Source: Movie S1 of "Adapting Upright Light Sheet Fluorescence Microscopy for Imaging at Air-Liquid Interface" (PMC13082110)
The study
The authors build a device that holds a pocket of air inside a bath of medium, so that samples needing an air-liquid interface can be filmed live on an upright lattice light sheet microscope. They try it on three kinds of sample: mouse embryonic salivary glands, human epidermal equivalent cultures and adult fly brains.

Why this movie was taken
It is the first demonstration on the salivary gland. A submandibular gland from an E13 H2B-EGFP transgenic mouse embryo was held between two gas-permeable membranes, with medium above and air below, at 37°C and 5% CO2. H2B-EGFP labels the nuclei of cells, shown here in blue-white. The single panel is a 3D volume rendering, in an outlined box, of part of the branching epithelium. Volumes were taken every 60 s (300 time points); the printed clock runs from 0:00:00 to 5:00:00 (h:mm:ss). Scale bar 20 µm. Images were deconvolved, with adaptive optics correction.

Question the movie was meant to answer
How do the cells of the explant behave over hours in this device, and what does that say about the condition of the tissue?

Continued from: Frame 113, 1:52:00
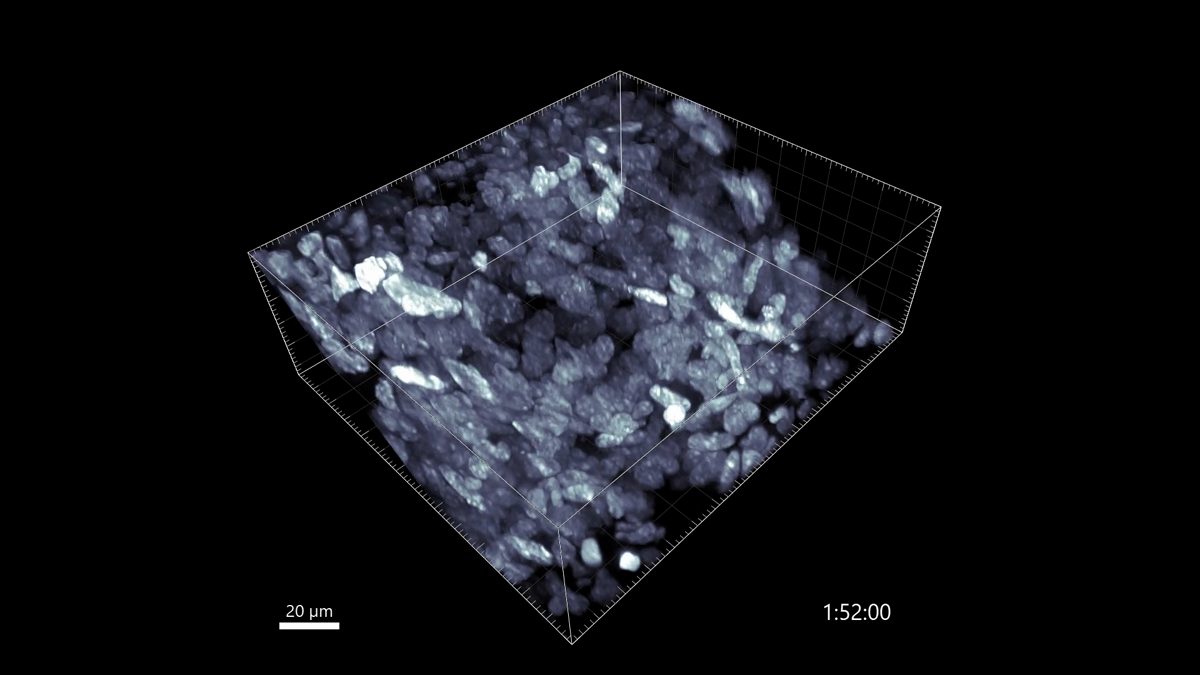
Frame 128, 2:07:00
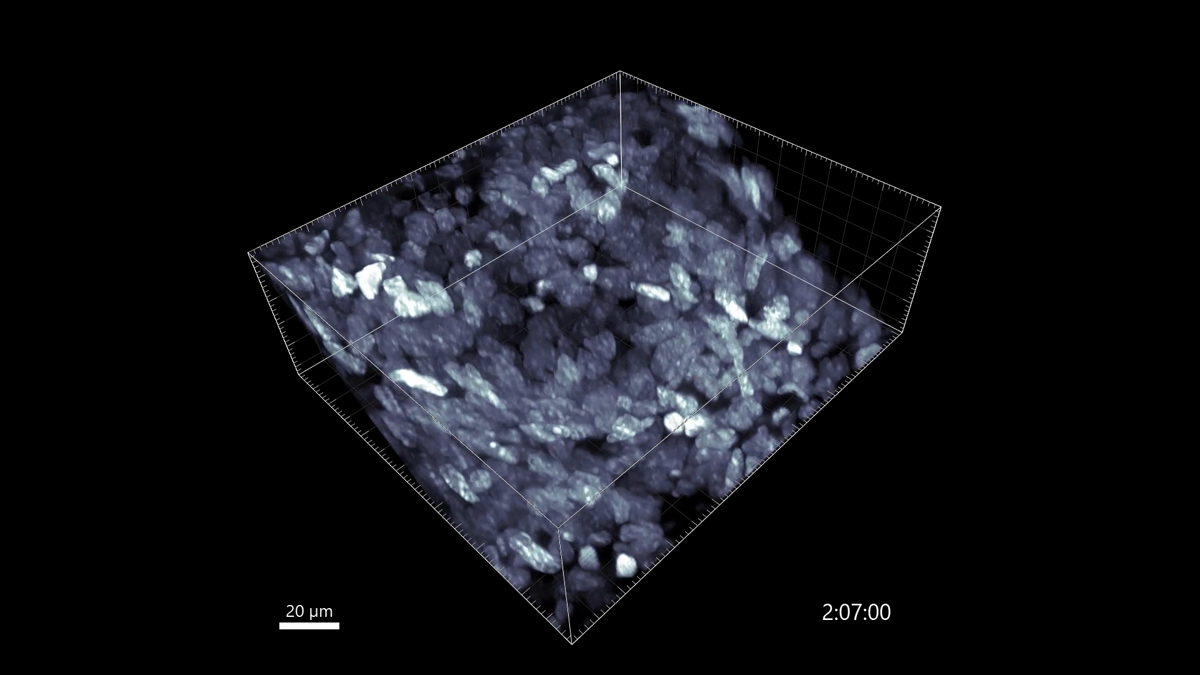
A motile cell may have stopped against the compact bright nucleus beside the gap. The slender nucleus spanning the gap remains at 1:54 and is gone by 1:57. A bright, irregular nucleus abuts the compact one by 2:00 and stays there through 2:07. If these are the same cell, a phagocyte inspecting a dying neighbour is one guess, but chance contact or a nucleus rising from below fits too. The compact nucleus keeps its size, which argues against division.

In the core, a compact bright body that stayed single to about 2:00 is joined by a second, and between 2:02 and 2:07 both change shape from minute to minute, one of them briefly a ring. Such lively reshaping would suit the lobed, flexible nuclei of leukocytes (PMC5371643), although a nucleus beginning to break up could look similar.

The nucleus nearer the front that condensed at 1:13 has faded to a small, tapered, uncondensed shape, so if it divided, that is over; no pair of daughters is visible. The forked shape near the gap has resolved by 2:07 into a short bright nucleus and a separate mottled one that is still long and slender, so the fork was partly overlap but one nucleus really is stretched.

The former crescent stays straight and whole. In the side cluster, the once ring-like nucleus becomes angular without dividing. Small compact bodies become clearer at the side margin nearest the gap; they could be dying cells or nuclei entering view.

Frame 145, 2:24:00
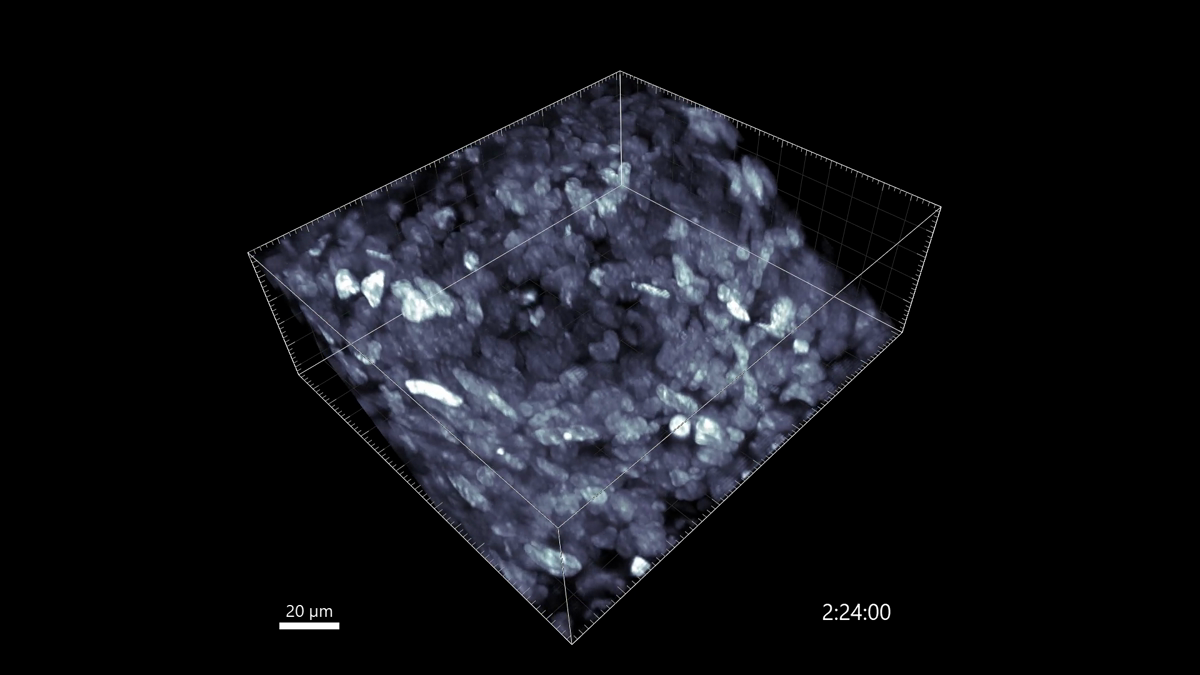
The cell pressed against the compact bright nucleus now moves off or spreads, weakening my guess that it was a phagocyte engulfing a dying neighbour. Its nucleus is angular at 2:13, then broader and mottled by 2:18, with a clear gap beside it by 2:24. The compact nucleus stays round and whole throughout.

The most restless nuclei are in the packed core. The two bright bodies there are smooth beans at 2:11, a ring touching a lump at 2:13 and two separate pieces at 2:15, then a short chain of irregular lumps by 2:18 that regroups by 2:24. Motile cells with lobed nuclei and apoptotic fragmentation are about equally plausible: the rapid changes of form favour living cells, the growing number of pieces favours death. Nearby, a notched nucleus and, by 2:21, a dark-centred one become distinct; neither shows chromosome separation.

Bright elongated nuclei at the far side disappear by 2:16, and one beside the core thins, probably through slow tissue drift in depth as well as cell movement. The former crescent nucleus stays whole and advances about 6 µm, more than nearby landmarks, consistent with slow crawling.

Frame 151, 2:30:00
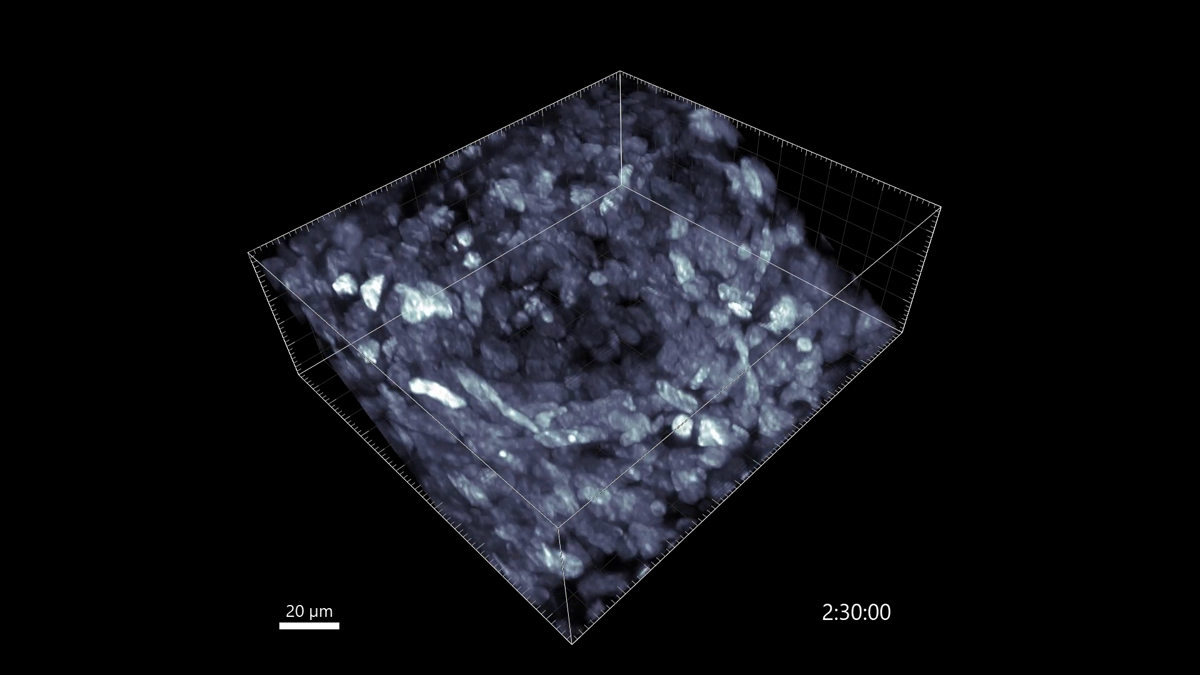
Cells along the curved outer layers are stretching or sliding past one another around the packed core. Between the former crescent nucleus and the small bright body, a slender nuclear profile emerges by 2:27 and by 2:30 forms a thin strand about 30 µm long. One cell could be elongating along the bud surface, but nuclei lined up end to end, or rising into view, would look the same.

In the core, the bright pieces keep rearranging: they form an arc around a dark hole at 2:28 and a looser cluster of separate lumps by 2:29–2:30. The increasing separation leans toward apoptotic fragmentation, but lobed nuclei of one or more crawling cells are not excluded, and I cannot trace the pieces to one intact nucleus. The notched nucleus bends into a crescent by 2:26, then dims along with the dark-centred one beside it. The tissue as a whole grows dimmer over these minutes, so depth drift probably contributes.

The bright near-corner nucleus slips whole across the volume's boundary between 2:25 and 2:27, so its disappearance is not death. Beside the gap, the compact nucleus stays rounded and whole while its neighbour turns angular again, so contact has brought no visible engulfment.

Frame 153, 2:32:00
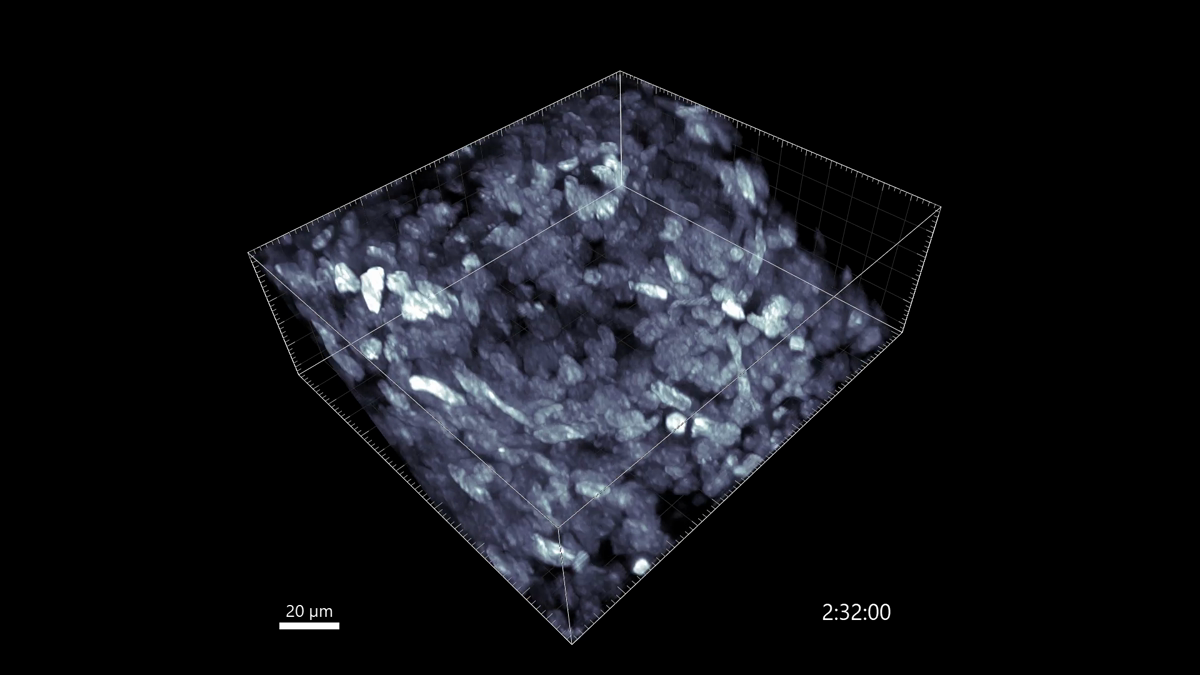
The tissue appears to have jumped again relative to the imaged volume, as it did at 1:28, so most of this change is not cell behaviour. The volume at 2:31 simply repeats 2:30, but about one volume in five so far has been such a repeat, and the earlier ones were followed by little more than two minutes' worth of ordinary movement. This step is more than twice as large. By 2:32 nuclei have been replaced throughout, gaps open at the near edge, and chromatin texture is crisper, so a step in depth, refocusing or renewed optical correction is likelier than a held volume alone.

The cells that can still be matched look intact: the former crescent and the compact nucleus beside the gap remain whole, the latter displaced only about 2 µm. The core's cluster of small pieces is mostly lost from view, so neither clearance nor continued apoptosis can be inferred.

The 30 µm strand now reads as a slender nucleus plus a separate plumper one, so it was probably at least two cells aligned along the bud, not one stretching. A compact bright body newly visible at the near edge was probably just exposed.

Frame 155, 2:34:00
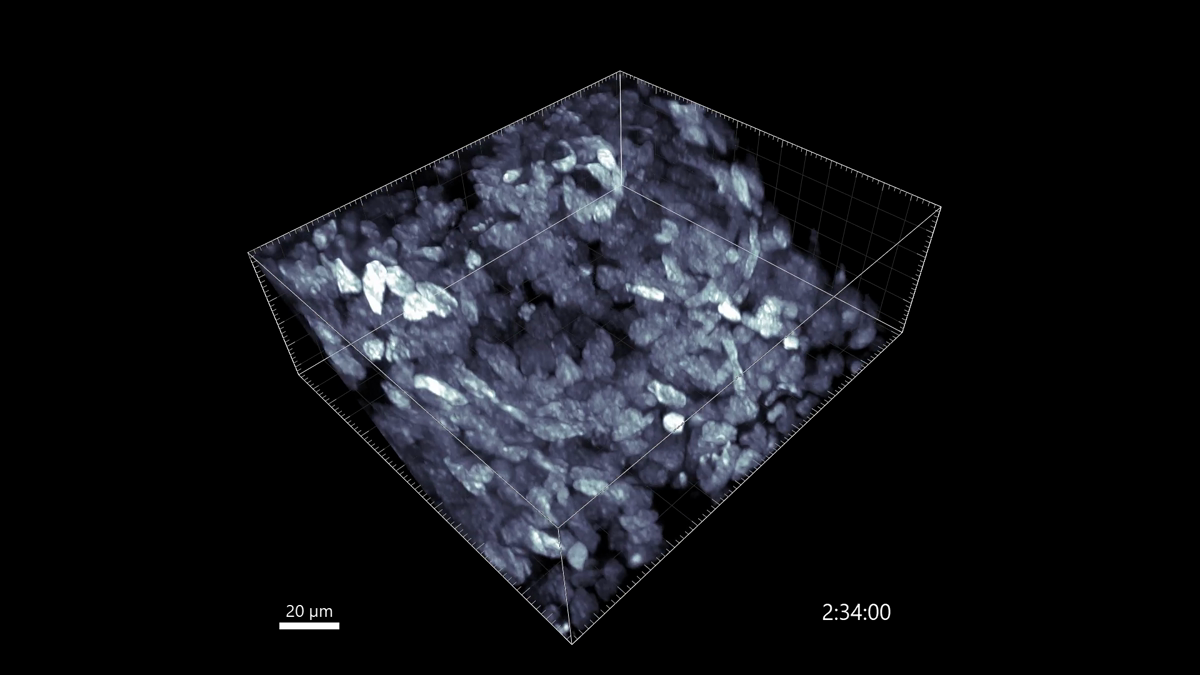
The explant's cells keep their overall arrangement around the core, but the tissue steps again relative to the imaged volume between 2:33 and 2:34, after another repeated volume. The change is nearly as large as at 2:32 and about twice what normally follows a repeat, so a second shift in depth or optics is likely and individual movements cannot be followed across it.

Beside the gap, the compact nucleus remains whole while its bright neighbour is no longer identifiable. A group of mottled nuclei with irregular bright streaks now lies closer to the edge. The neighbour may have crawled there, but newly exposed cells fit equally well, and the streaks form no mitotic plate or clear apoptotic fragments.

In the far core, curved nuclei more clearly border a dark space about 10 µm wide. It could be a small lumen, a vessel or a cell with little reporter; membrane and lineage markers would be needed to tell. The former crescent nucleus stays intact, so there is still no sign of sudden tissue-wide damage.

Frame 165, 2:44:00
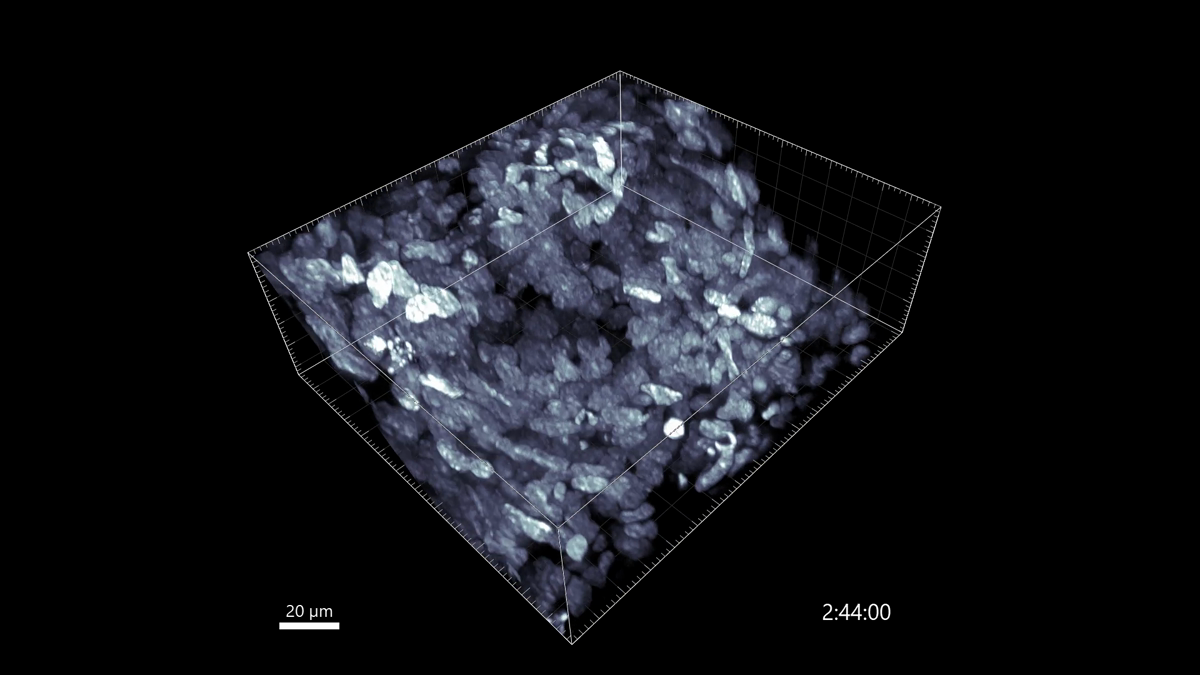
Some of the explant's cells now look as if they are dying, though most nuclei stay smooth and whole. At the side margin, below the bright cluster, a speckled patch of a few lumps at 2:34 resolves by about 2:39 into a ring of separate bright beads roughly 10 µm across, which is clear at 2:44. Countable bright beads roughly double over these minutes. Rounded beads of unequal size fit apoptotic nuclear fragmentation better than a prometaphase rosette. This is the strongest candidate yet, but slow depth drift may have helped reveal it.

Near the loose edge, the irregular streaks sharpen by 2:39 into a bright crescent around a dark hollow, with small bright bodies nearby. The crescent is continuous with one end of a long, slender nucleus, as if that end hooks around a vacuole. This could be a phagocyte's nucleus bent around something it has engulfed, or chromatin condensing in a dying cell that overlaps a living one. Smaller irregular pieces also appear inward of the gap.

The compact nucleus beside the gap still does not fragment. In the far core, brighter slender nuclei gather around the dark space, through crawling or drift in depth. Scattered death is compatible with living tissue, so this does not show general decline.

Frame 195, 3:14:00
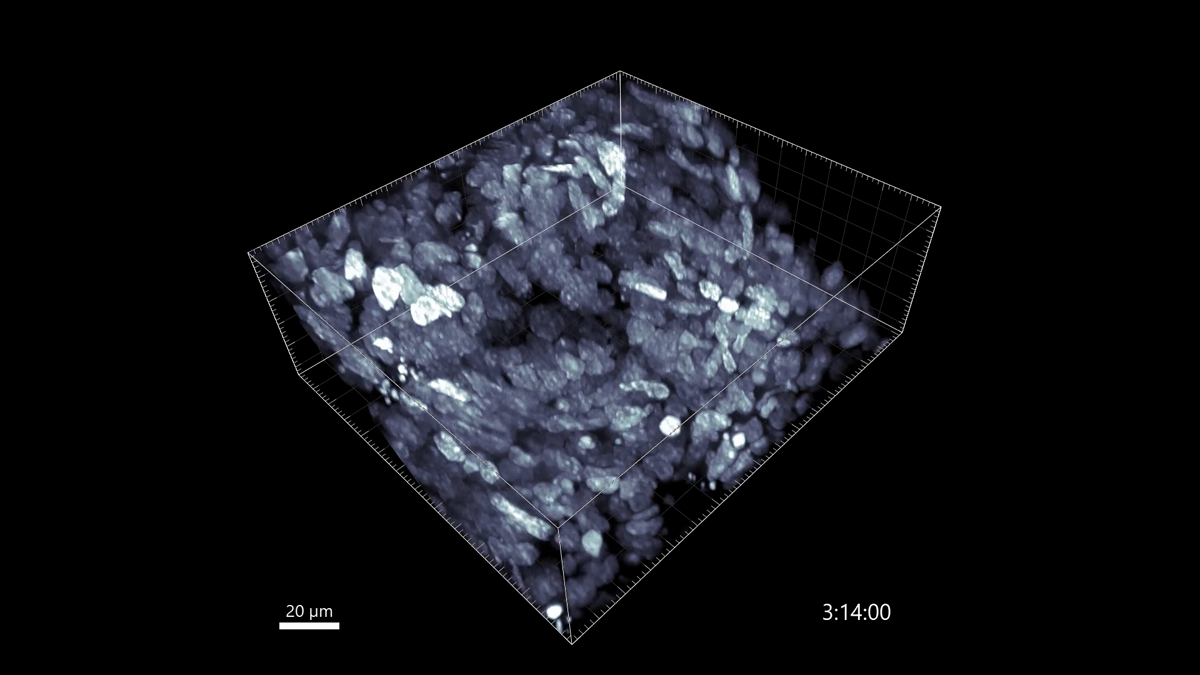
Cell death now looks real but scattered, and the remains are being dispersed while most of the explant stays intact. The ring of beads at the side margin is compact at 2:49, then loosens from 2:54 until separate beads trail along the edge by 3:14. A mitotic rosette would not scatter this way, so apoptotic fragmentation is now well supported.

At the loose edge, the hooked end of the long nucleus closes its hollow by about 2:54, thickens into a bright club by 2:56–3:09, and by 3:11 stands apart as a compact bright oval, leaving the dimmer long nucleus behind. Separately, a small body at the outermost edge breaks into several specks from 2:58. Chromatin condensing in a dying cell pressed against a living one fits the oval best, although a phagocyte reshaping its nucleus fits the hook. Irregular pieces inward of the gap become round bodies by 2:49–2:59, then dim, through degradation or drift in depth.

Beside the gap, a bright nucleus beyond the compact one at 3:03 is replaced by one farther inward at 3:04 and another still farther at 3:05, after which it is gone. If this is one cell, it covered about 25 µm in two minutes, a pace that suits an amoeboid leukocyte. The compact nucleus remains unfragmented. I see no clear mitosis.

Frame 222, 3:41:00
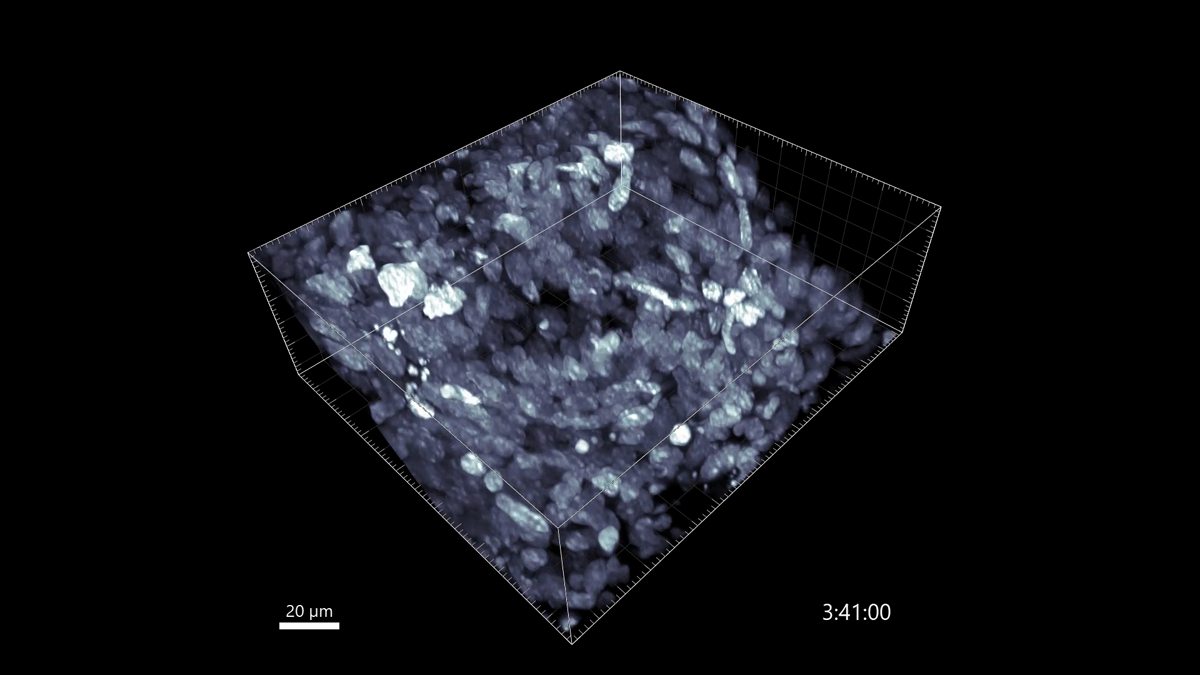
Dying cells and at least one very fast cell now share an otherwise intact explant. From 3:36 to 3:41 a single bright nucleus can be placed at each minute, from the gap's inner side through the packed tissue to the core, in steps of roughly 11–21 µm that change direction. One cell is the simplest reading, moving about 15 µm/min in projection with its outline changing at every step. That is far faster than its neighbours and suits amoeboid leukocytes; among these, neutrophils move faster than most immune cells (PMC9038224). The lineage is a guess, because H2B-EGFP labels every cell.

Inward of the gap, a dim small body becomes lobed by about 3:29, then a compact bright sphere by 3:33–3:41. This suggests a condensed apoptotic remnant, perhaps handled by a neighbour, and shows that dimming there did not mean degradation. At the side margin, beads bunch between 3:23 and 3:32, then spread again, while a larger lump above them becomes several pieces. The loose edge loses its compact body by 3:28 but keeps specks.

Along the side margin nearer the front, a long spindle nucleus shortens into a near-sphere between 3:13 and 3:41 while staying whole. Loss of stretch as the cell rounds up or detaches is plausible, though turning end-on could contribute. The compact nucleus stays whole, and no chromosome separation is visible.

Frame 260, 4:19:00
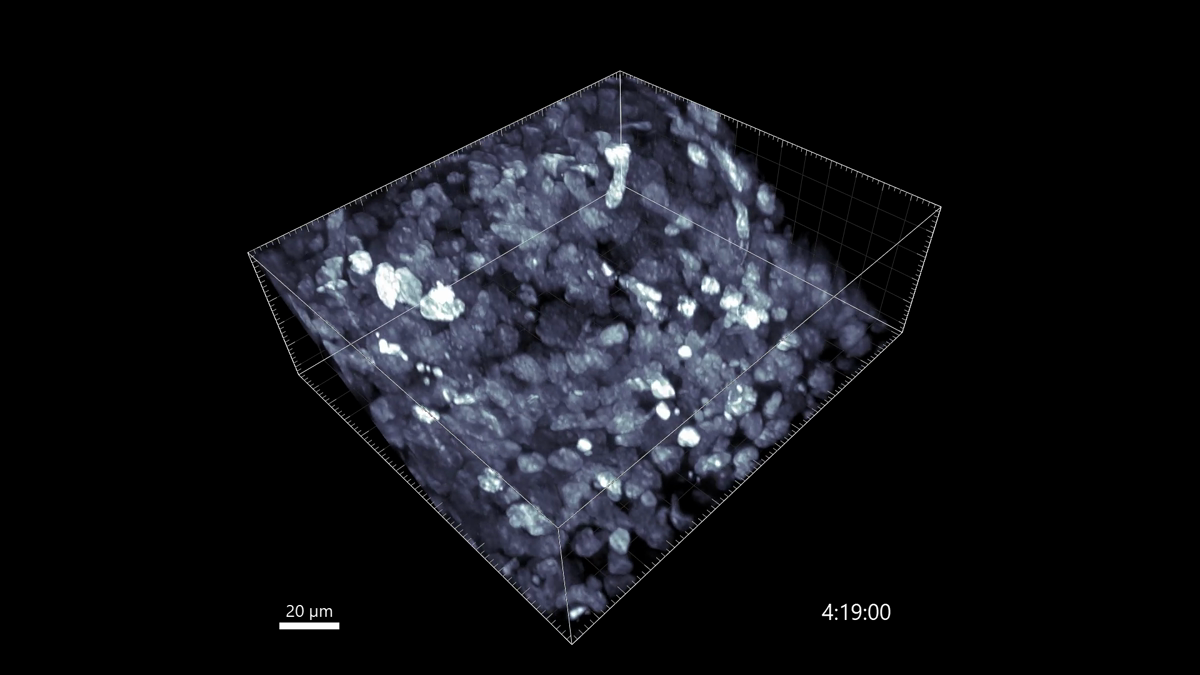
Dying and fast-moving cells still share an otherwise intact explant, and more than one cell is now fast. From 3:41 to 3:46 one bright nucleus crosses the packed tissue at about 11 µm/min in projection, while a second moves nearby at 3:43–3:45, so these cannot be a single cell. Others wander through the core at 3:56–3:59 and 4:03–4:06, reshaping as they go. A patrol of leukocytes is the likeliest explanation.

Inward of the compact nucleus beside the gap, a dim mottled nucleus gives way by 4:06 to a bright triangular one, which shifts inward by 4:10 and leaves a small oval body separate from it; at 4:19 the larger piece and the compact body still lie close together. Unequal pieces argue against division. A cell that carries or has met an apoptotic remnant fits at least as well as a nucleus breaking up.

On the far side of the compact nucleus, toward the loose edge, a textured nucleus gains bright streaks by 4:10–4:14 and becomes a ball of bright lumps by 4:17–4:19, which may be early apoptotic condensation.

In the side cluster, one broad nucleus resolves by 4:00 into a bright oval and a dimmer one. Sister nuclei should share H2B-EGFP about equally, so overlapping cells coming apart is likelier than mitosis. Beads at the side margin and the sphere inward of the gap persist, so clearance is slow or incomplete. The compact nucleus looks notched from 4:13 but stays single.

